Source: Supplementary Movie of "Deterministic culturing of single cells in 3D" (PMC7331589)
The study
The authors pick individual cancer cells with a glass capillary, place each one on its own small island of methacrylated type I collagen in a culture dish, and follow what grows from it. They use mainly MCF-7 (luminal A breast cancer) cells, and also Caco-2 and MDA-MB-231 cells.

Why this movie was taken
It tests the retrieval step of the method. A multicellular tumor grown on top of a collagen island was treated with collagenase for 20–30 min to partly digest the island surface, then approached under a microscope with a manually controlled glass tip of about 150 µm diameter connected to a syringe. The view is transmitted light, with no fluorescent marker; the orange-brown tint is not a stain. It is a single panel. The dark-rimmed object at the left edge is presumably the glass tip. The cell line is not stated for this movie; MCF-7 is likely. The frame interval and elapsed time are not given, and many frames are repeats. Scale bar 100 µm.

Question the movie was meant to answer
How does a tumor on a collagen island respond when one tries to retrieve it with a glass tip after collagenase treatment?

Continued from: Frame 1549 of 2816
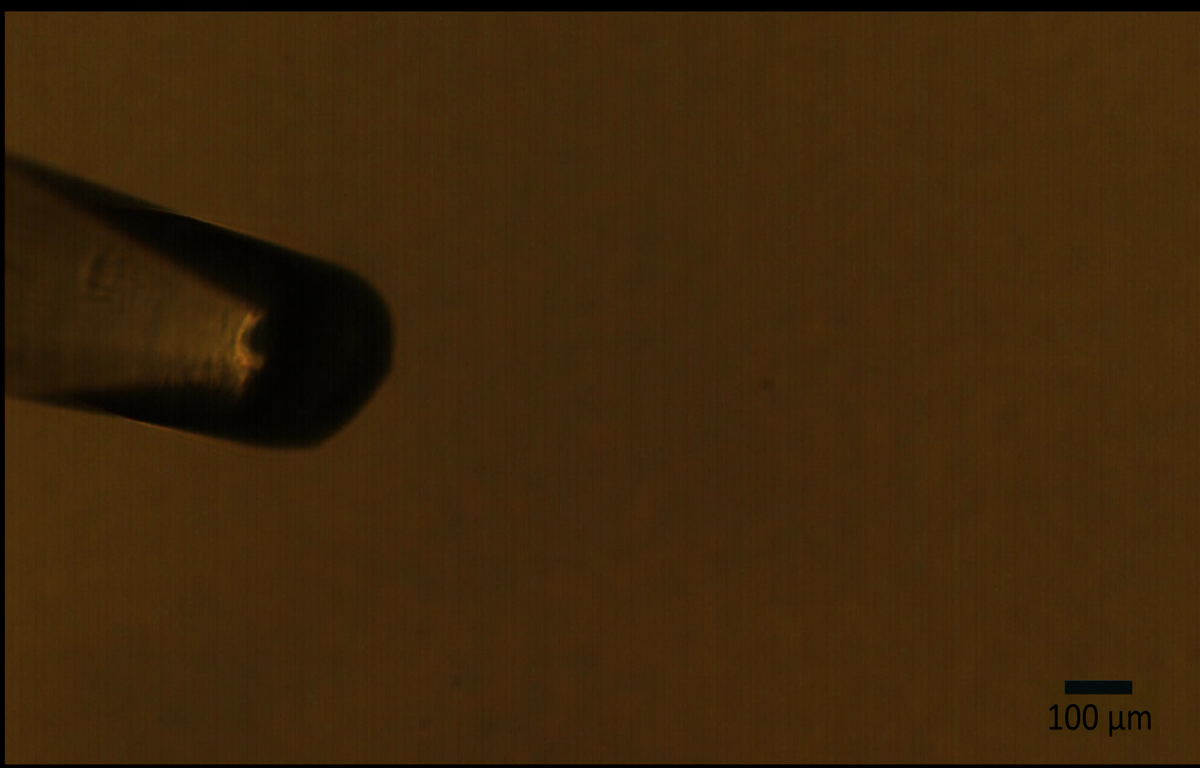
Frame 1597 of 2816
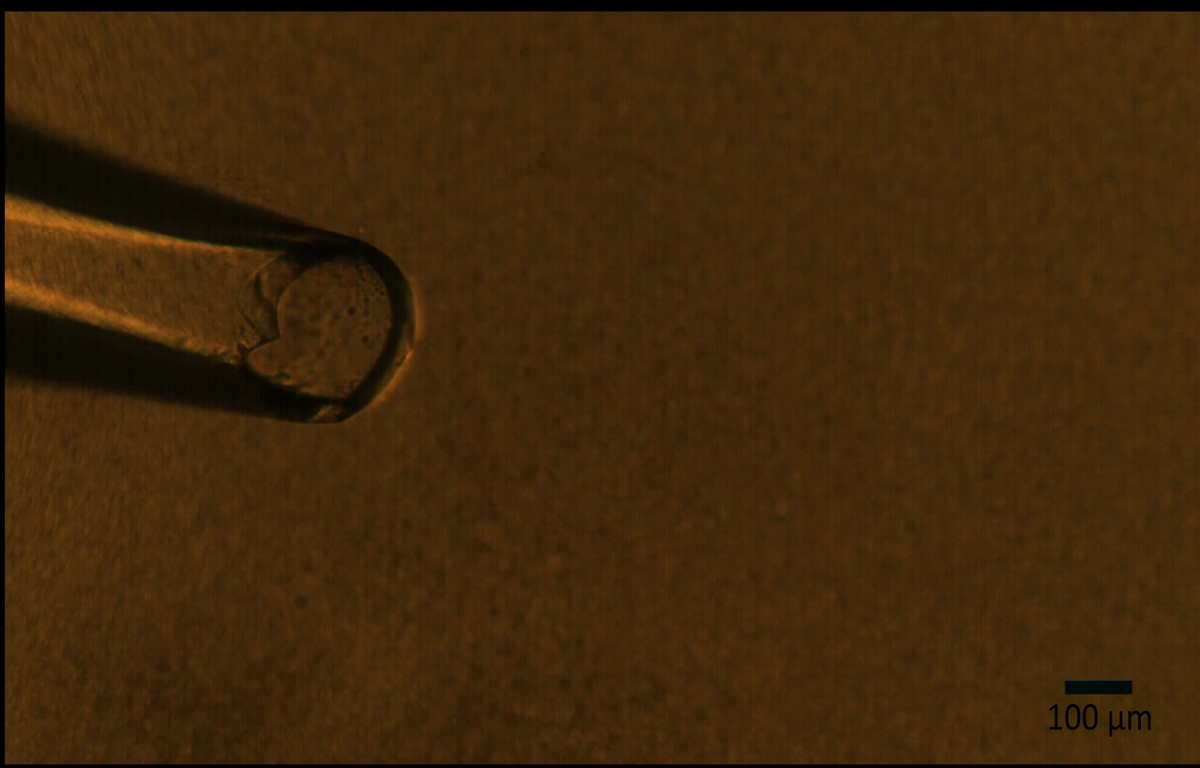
The tumor is still out of sight, but the tip has probably been lowered back into liquid, perhaps over a fresh surface, ready to release it. The mouth changes in one abrupt step from nearly black to transparent, as expected when liquid replaces air around the glass and reduces refraction; a cut in the recording is possible. This supports the earlier view that the darkness was optical rather than packed or dying tissue.

The visible lumen now transmits the grainy background and lacks the dense, mottled tissue seen during uptake. The tumor therefore probably sits farther up the shaft, if it is still inside. The small dots in the mouth could be debris or shed cells, but none leaves the opening. Whether the junctions survived remains untested.

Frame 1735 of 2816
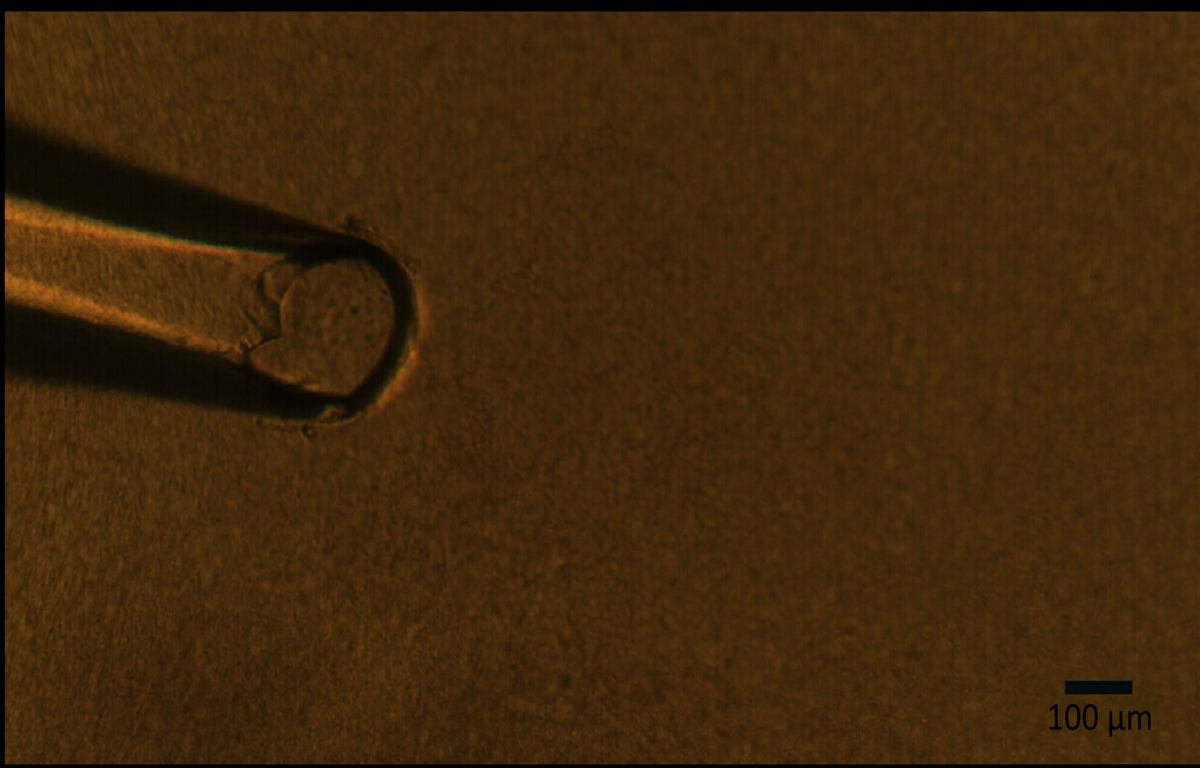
The tumor has not emerged, but a few loose cells or bits of debris now gather around the outside of the mouth. One ragged clump approaches one side of the glass by roughly 40–50 µm, then slows and stops beside the rim. A round, ring-like particle about the size of a single cell appears on the opposite side and stays put. None is seen leaving the lumen. They could be cells or matrix scraps carried over on the outer glass, perhaps including remnants from the rim lobe that ended up there, or unrelated debris brought in by weak flow. Settling or refocusing could also explain their appearance, since the background grain sharpens as the mouth softens slightly.

The specks in the mouth keep their arrangement, so they probably adhere to the glass or lie in its optical path rather than moving with outflow. The tumor, if still inside, is not visibly being pushed out, and its cohesion and viability remain untested.

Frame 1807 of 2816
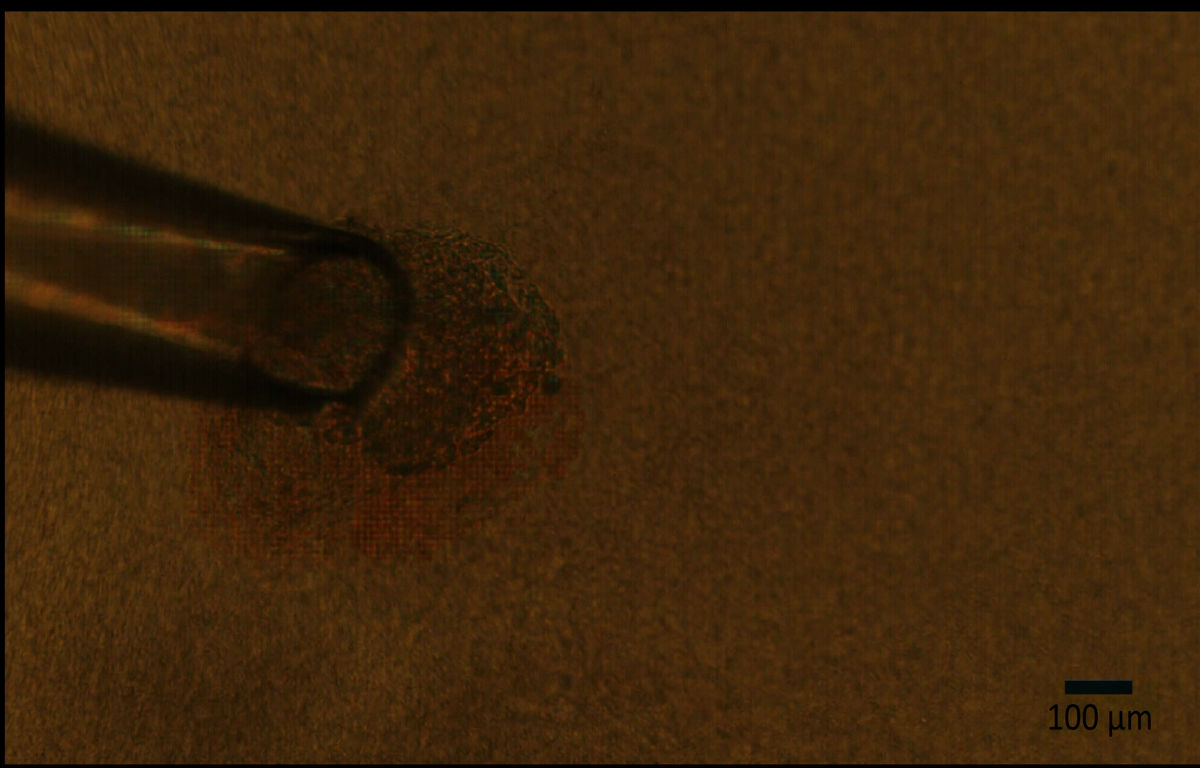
The tumor is coming back out of the tip, which confirms that it was stored farther up the shaft. Dense mottled tissue first refills the lumen, almost certainly driven by syringe pressure, and a few dark cells lead it through the mouth. These may belong to the rim that entered last, though their identity cannot be traced.

Release is uneven: the leading cells reach about 140 µm beyond the glass, gain only some 30 µm more by the next recorded image, and a much broader lobe then emerges. Changing pressure or intermittent wall friction could explain this. The lobe spreads to roughly 375 µm, wider than the opening, so the tissue is probably unfolding and recoiling elastically once the glass no longer confines it. Its stillness afterwards is only a run of repeated frames. Its mostly continuous mass suggests that many cell–cell junctions survived the squeeze. The ragged leading edge could include loosened or damaged cells, however, and recording artefact obscures the fainter surrounding patch. Tissue still darkens the lumen, so release is incomplete, and viability remains untested.

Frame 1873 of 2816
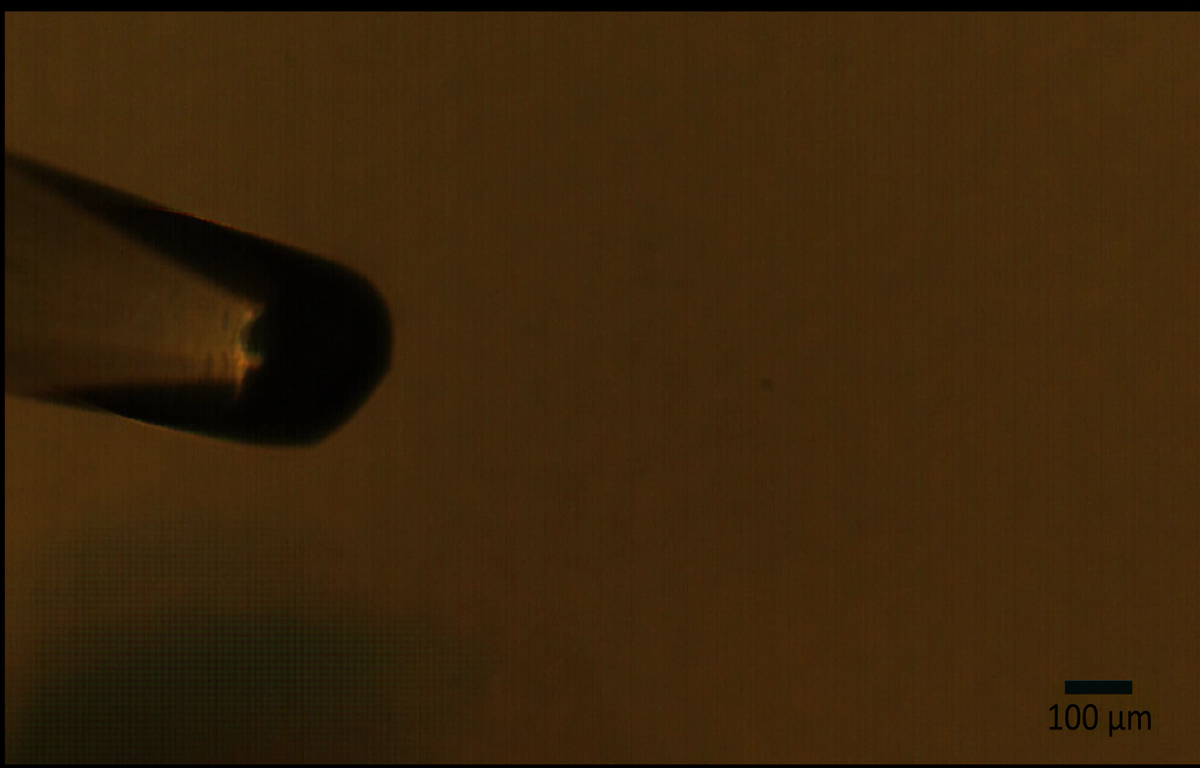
The tumor leaves the tip as one large connected mass, so its junctions as a whole have survived both uptake and expulsion. The lumen clears between two recorded images and the tissue lies beside the mouth, roughly 850 by 450 µm, with a dense central band that is probably sheet folded on itself. Its outline then shortens and a lobe opens on the far side into a thinner flap where rounded cells can be resolved. Elastic recoil, residual flow or rotation could each explain this; active reshaping by actomyosin is less likely to dominate so soon after release.

Beyond the frayed flap a thin, granular sheet without visible cells extends up to about 190 µm and ends in a sharp, curved edge. It is probably a film of softened collagen that came away with the cells, which would mean that detachment partly reflects failure of the matrix itself; mucus or remnants of broken cells are less likely. The frayed flap and a small clump drifting apart suggest local damage or some cell loss.

The tip then lifts away. Its mouth turns black again although it is emptied, confirming that this darkness was optical, and the faint patch seen behind the loaded mouth is gone, so that patch probably belonged to the load. Viability and reattachment remain untested.

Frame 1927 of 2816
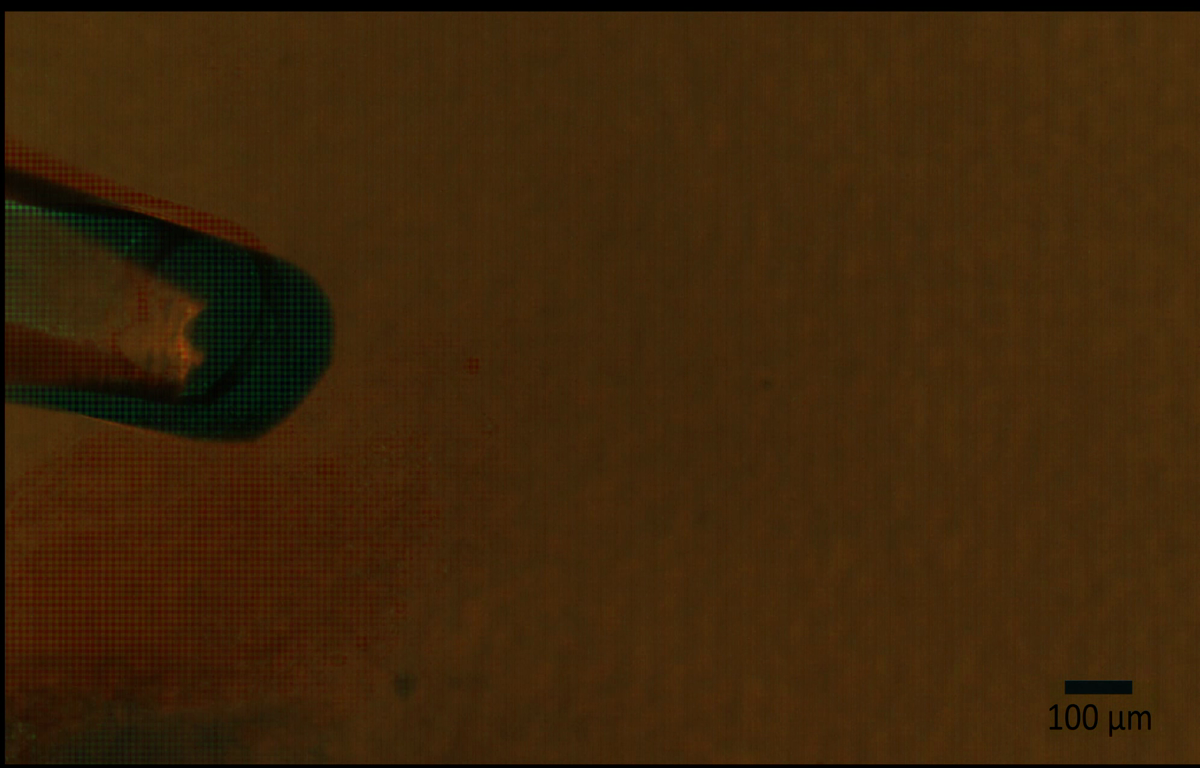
The released tumor is probably resting on the surface below, but it shows no readable change of its own. Its blurred shadow shrinks away toward the edge of view while the tip stays nearly still. A change of focus, movement of the dish or drift of the unattached tissue could each explain this, so it is not evidence that the cells dispersed.

At the end, the tip shifts back by about 85 µm, its mouth lightens and the background grain returns, as if the glass has re-entered liquid and focus has dropped to the surface again. Dark mottled material, probably the tumor's margin, then reappears at the edge of view. A small separate clump about 40 µm across lies nearby and could be the one that drifted off during release, though it cannot be traced. The broad gridded patch beside the tip is largely a recording artefact, so it should not be read as spreading cells. Cohesion, reattachment and viability cannot be judged here.

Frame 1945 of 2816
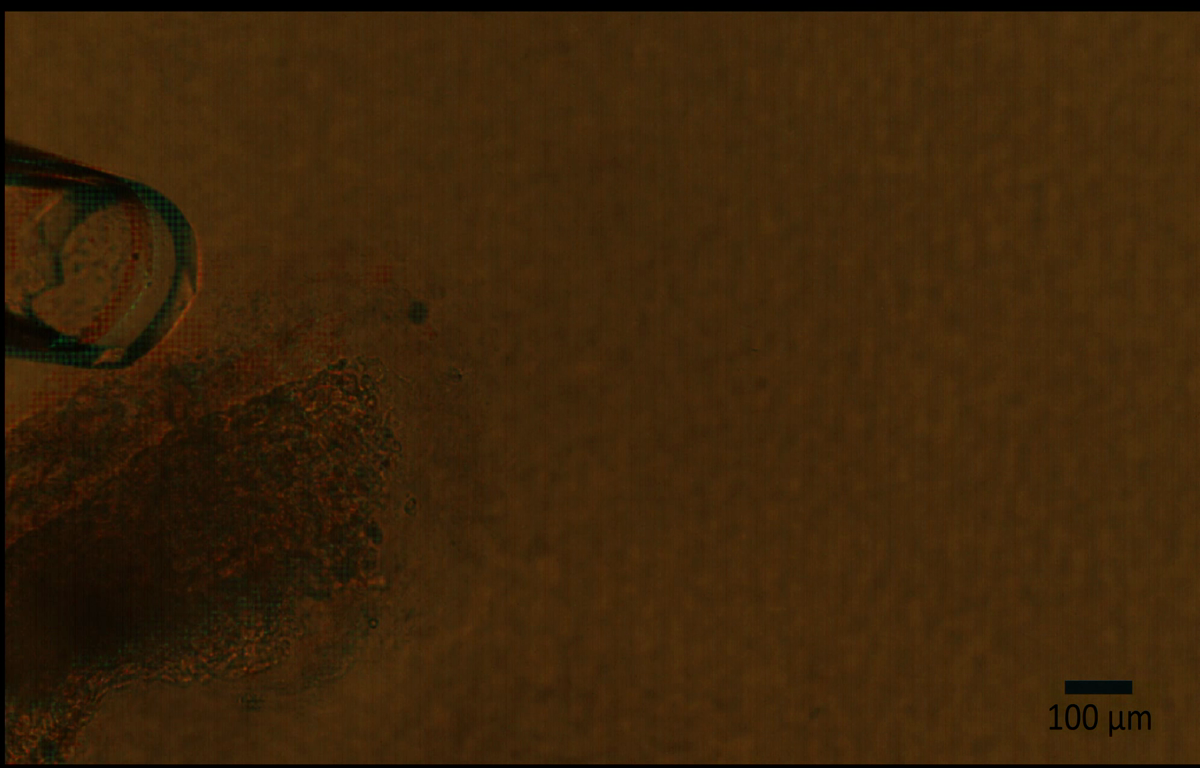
The released tumor lies beside the tip as one coherent, folded mass, so its disappearance from view was not dispersal. Nothing changes at first; then the tissue comes back abruptly and in focus. The small separate clump shifts by roughly 550 µm, and the tumor's near margin moves by a similar amount in the same direction, which fits movement of the dish or view better than independent drift of each. The tip retracts separately by about 200 µm, and the tumor does not visibly follow, so no strong tissue bridge seems to tie them together.

The tumor's dense core and diagonal ridge suggest that the sheet is still folded over itself, while rounded cells can be resolved in the thinner flap. Cell–cell junctions probably hold most of this together, perhaps helped by residual matrix. A few cells lie loose just beyond the frayed margin, consistent with limited shedding. The rim shows no obvious spreading, and reattachment and viability remain untested.

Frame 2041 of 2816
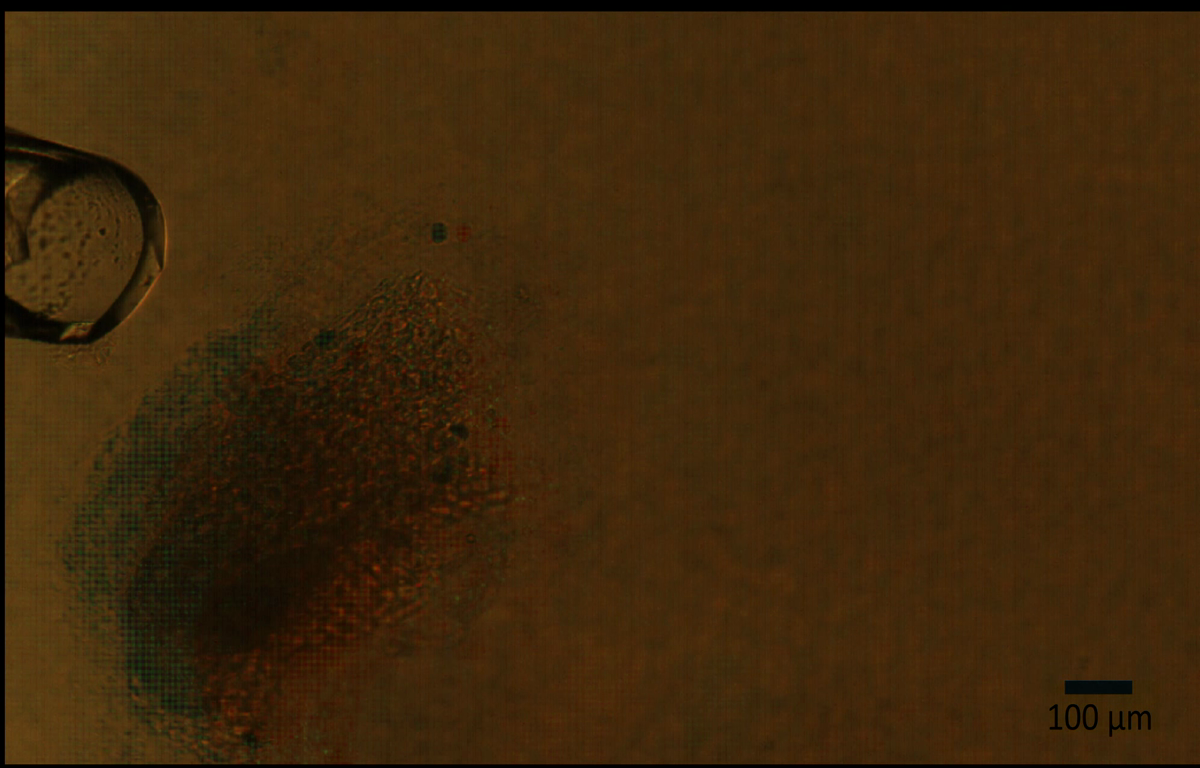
The released tumor drifts as one loose body, with no sign that it has gripped the surface. While the background texture stays fixed to within about 1 µm, the tissue creeps by about 20–40 µm and turns by roughly 6°, so this first movement is its own and not the dish's. Residual flow past an unanchored tissue would explain it, as expected if integrins have not re-engaged a substrate.

The mass then shifts abruptly away from the tip while the glass hardly moves. The dense core travels roughly 200 µm and the small separate clump about 100 µm. The background texture changes completely at this step, so the dish probably moved too and accounts for the shared part; the difference between core and clump again indicates turning. Double outlines in this frame make the distances approximate and blur the edge that faces the tip, but no strand to the glass can be seen.

The whole mass still measures roughly 850 by 450 µm, much as on release, so its junctions are holding and it has neither broken up nor visibly compacted. The dark, rounded cells at the frayed rim travel with it, so at least some remain attached. Specks in the mouth stay with the glass and may be adhering debris. Viability remains untested.

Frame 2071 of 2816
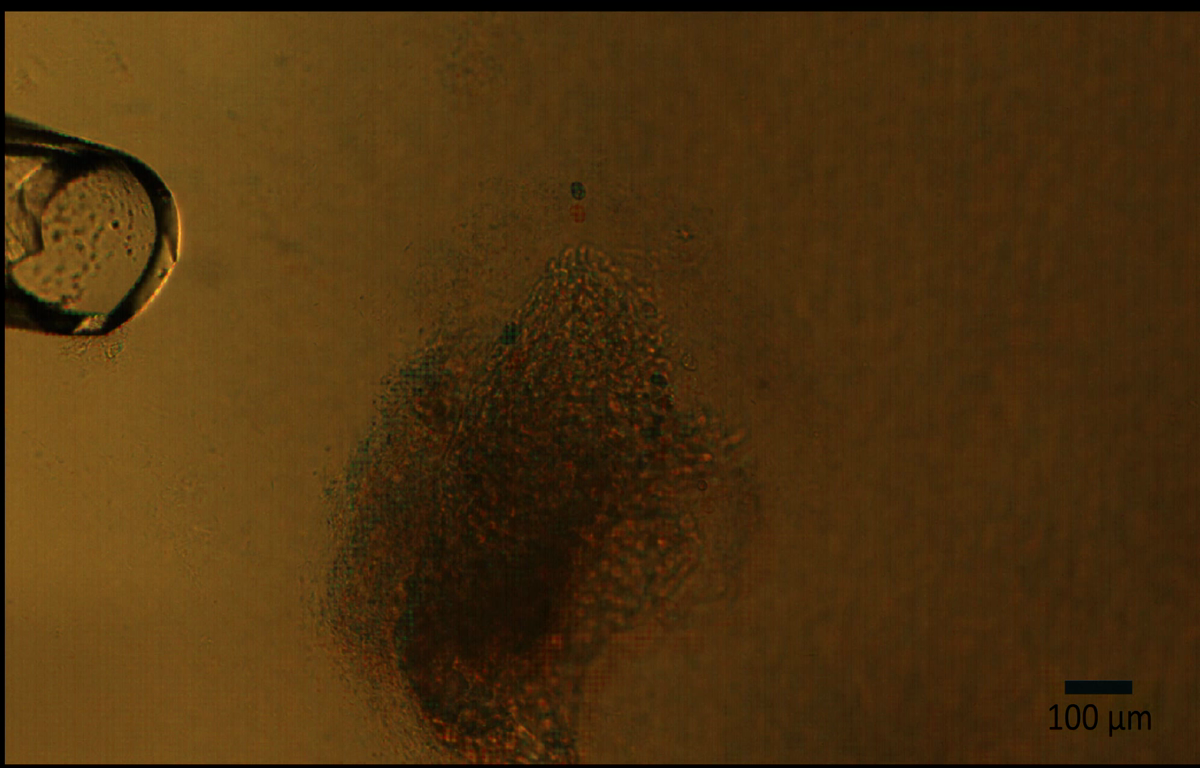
The tumor swings and drifts as a single unanchored body, moving away from the tip in two abrupt steps, the second larger. Its dense core travels about 340 µm and the dark cells at its rim roughly 270–300 µm, while the glass shifts only about 20 µm. This gradient fits a turn of about 15–20° on top of the drift, probably driven by residual flow. Dish movement could account for the drift, but not for the turn.

The two rim cells keep their spacing to within about 5%, so junctions, perhaps with leftover matrix, pass the motion through the tissue with little deformation. The small clump keeps its distance from them too and turns with them, so it is probably tethered by the faint veil of material beside it, rather than fully detached as I suggested. The edge toward the tip shows a thin, granular fringe with a few loose cells. No part stays pinned, so integrins have not visibly re-anchored the tumor.

